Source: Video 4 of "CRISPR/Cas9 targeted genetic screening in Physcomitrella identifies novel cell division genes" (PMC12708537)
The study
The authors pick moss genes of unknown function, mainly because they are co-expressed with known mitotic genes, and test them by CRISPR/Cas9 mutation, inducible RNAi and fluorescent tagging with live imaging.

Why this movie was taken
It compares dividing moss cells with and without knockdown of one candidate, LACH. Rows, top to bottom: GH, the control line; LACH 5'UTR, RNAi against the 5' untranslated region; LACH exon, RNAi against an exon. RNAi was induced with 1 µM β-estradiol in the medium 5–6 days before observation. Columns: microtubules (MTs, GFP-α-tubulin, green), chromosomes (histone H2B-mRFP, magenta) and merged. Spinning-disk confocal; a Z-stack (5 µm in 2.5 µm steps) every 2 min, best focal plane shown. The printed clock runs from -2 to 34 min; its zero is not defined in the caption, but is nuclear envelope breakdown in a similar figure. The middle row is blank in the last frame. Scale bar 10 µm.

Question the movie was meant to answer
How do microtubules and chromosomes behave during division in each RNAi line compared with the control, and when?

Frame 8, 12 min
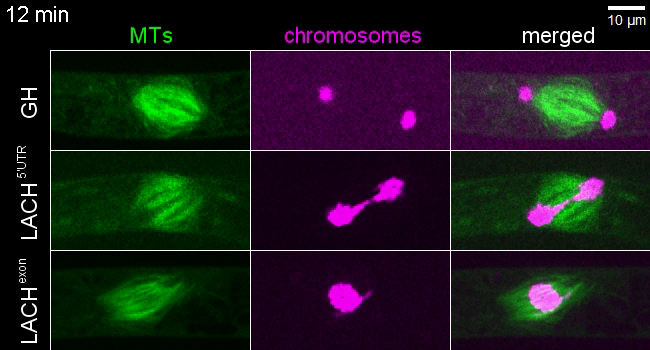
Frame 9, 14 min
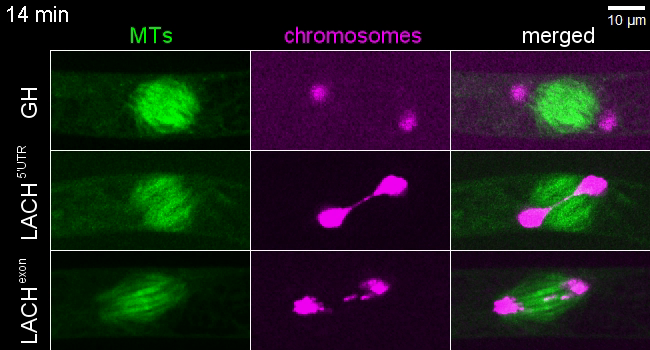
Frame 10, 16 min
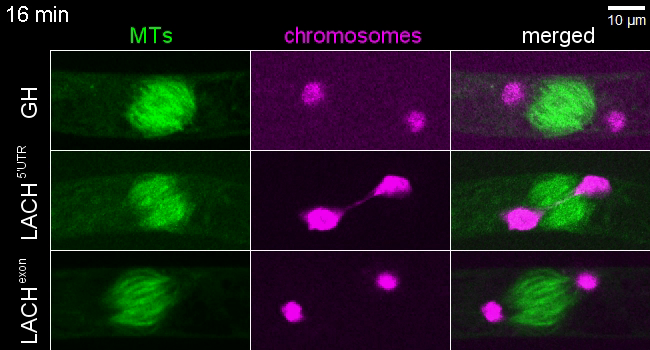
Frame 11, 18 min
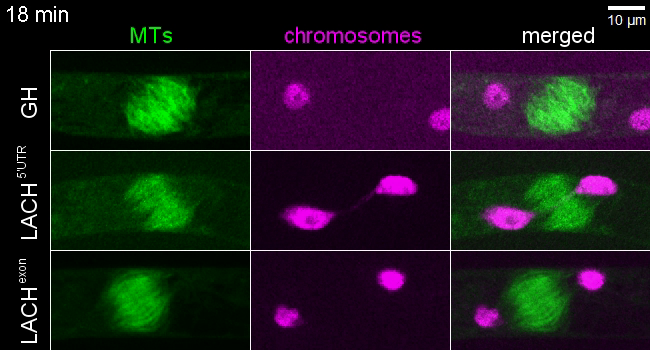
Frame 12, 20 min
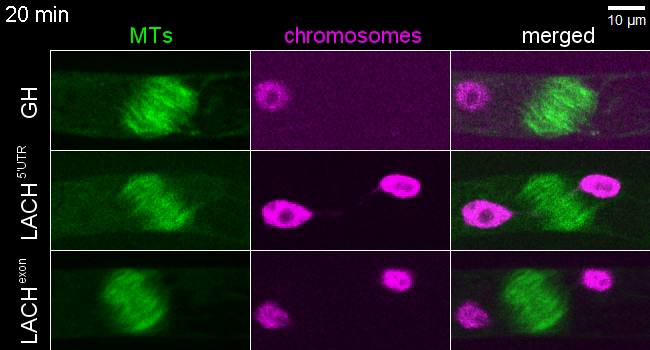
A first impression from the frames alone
Phragmoplast reaches the side walls and clears around a persistent chromatin bridge. Seen: the array is divided or notched along the bridge from 12 to 18 min, fills in, then opens a gap at 24 min and becomes cortical by 26-28 min. Continuous H2B is followed between nuclei until 24 min, with spots across the plane at 26 min. Established knowledge in the notes: in moss kinetochore knockdowns, longer-lasting midzone chromosomes usually prevented plate formation despite phragmoplast-like arrays. Inference: a thin thread may be tolerated where whole chromosomes are not, or the plate failed unseen.

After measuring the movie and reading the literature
Division machinery finishes despite a DNA thread
In one moss cell depleted of LACH, a thin DNA thread stayed stretched between the separating nuclei while the microtubule machine that builds the new wall expanded to the side walls and cleared no later than in a control cell, but the movie cannot show whether a wall actually formed.

What could not be tested comes first. There is no wall or membrane marker, the bridged cell is followed only to 32 min, one focal plane is shown, and there is one such cell. Whether a wall formed, and whether the thread was cut, stays open.

When a plant cell divides, the phragmoplast, a disc of microtubules, builds the new wall from the middle outwards and ends as a ring at the side walls. In moss, chromosomes that linger in the middle are reported to stop this: 96% of such kinetochore-knockdown cells had cytokinesis defects, although all built a phragmoplast-like array. Is a thin thread treated differently?

The thread is real in this cell (1 of the 2 LACH RNAi cells shown; in the other, midzone chromatin appears only at 14 min). A thick bridge at 12 min thins to a beaded thread that crosses the plane at one fixed place until 26 min, above every null path in all three rows. At 30 min crossing is probable: signal over the 11 um past the plane exceeds all nulls, but the first half of that stretch does not. At 28 and 32 min nothing is seen past the plane. Focus changes or cutting would both fit.

The microtubules empty from the centre between 22 and 28 min and remain at both walls. Half-emptying comes about 11 min after the first anaphase frame, against 15 in the control and 13 in the exon cell, one cell each. The reported notch is slight (13% at 12 min) and gone by 18. The 24 min opening is not at the thread; it is the ordinary central clearing seen in all rows.

The leap to a finished wall is not supported. In the paper's Video1 a cyr1cyr2 cell also carries its microtubules to both walls, yet its nuclei later come together. I first took the tighter look of the LACH cell's foci as a hint of success; measured, focus size and early brightness do not separate the two, so I withdraw it. Two other proxies failed in the control row.

The paper's Figure 4C shows this cell to 20 min, and 4E counts about 4 lagging of 16 in this line; LACH text and supplementary legends do not discuss bridge fate or cytokinesis. New here is only the timing: microtubules reached the walls on schedule with a thread across the plane, in one cell. A sealing wall is about 40% likely, closure around an unbroken thread about 22%. FM4-64 with H2B in many bridged cells, followed for hours, would decide.

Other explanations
1. MTs reach the walls but no sealing plate forms (about 60%). For: in 1 of 1 cyr1cyr2 #1 cell in Video1, MTs reach both walls at about 40-46 min, yet the nuclei come together later (about 185 px, 19 um, apart at 30 min; 43 px, 4.4 um, at 80 min; checks, scale); kinetochore knockdowns fail with phragmoplast-like arrays. Against: no failure sign by 32 min, but the window is too short for one.
2. The thread is cut before or during expansion, leaving two aligned ends (about 30%; compatible with either plate outcome). For: beads, weak signal at the plane, nothing past the plane at 28 and 32 min, and no excess just past it at 30 min. Against: crossing signal at 26 min and farther signal at 30 min; focus changes explain the gaps.
3. Thread not chromatin, or bleed-through or compression (under 5%): it is continuous with the thick 12 min bridge at a fixed place and absent from other rows.
4. Best-plane choice hides that thread and MTs lie in different planes (about 20%). For: single plane, 2.5 um steps. Against: MT signal at the thread at 16-24 min.
5. The 24 min opening is caused by the bridge (under 10%): dip off the bridge; controls clear alike.

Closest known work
Nearest, opened: PMC6433463 (Kozgunova 2019, same moss, GH line and inducible RNAi). Lagging chromosomes under 4 min never disturbed cytokinesis (16 of 16 cells); longer ones, even one chromosome, gave defects in 96% of 28; all cells made phragmoplast-like arrays; failures lacked focused overlap and an FM4-64 plate. Same: midzone chromatin with a phragmoplast-like array. Left as new: a thin nucleus-to-nucleus thread followed while MTs become cortical on time. Not new or not known: the plate outcome, so this neither contradicts nor extends their rule. 
Opened in passages: PMC7987345 (SABRE): normal phragmoplast expansion can be followed by failed plate maturation. 
Not opened, abstract openings only: PMC8505897, PMC4718638 (chromosome bridges may persist unbroken, or rarely break in anaphase), PMC8160109 (abscission checkpoint review). 
Ten searches of titles and abstracts found no plant report of a phragmoplast closing on a chromatin thread; older cytology of dicentric bridges is poorly covered.

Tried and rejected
Retracted from my first report: that tight cortical foci distinguish this cell from the failing cyr1cyr2 cell. Measured, the failing cell's foci are not larger (5-20 um2 at 38-46 min against 12-29 um2 here at 26-32). They fade (94 and 125 at 40 min to 61 and 75 at 46) while the 5'UTR foci hold (116 and 129 at 26 min to 115 and 131 at 32), but over 38-44 min they hold comparably (100 to 82, 120 to 131), and exposure and bleaching differ, so the comparison does not discriminate.
Narrowed: crossing at 30 min, from shown to probable; the high z values of a check came from small null spreads.
Failed positive controls: midzone overlap sharpness (GH 0.97-1.06, same range in all rows) and a dark plate line in GFP background (no dip in GH either).
A check values past the plane at 24 min used a wrong slope and are not used. Automatic nuclear segmentation of Video1 caught label text and was unstable at about 48-72 min; only 30 and 80 min separations, checked by eye, are used.

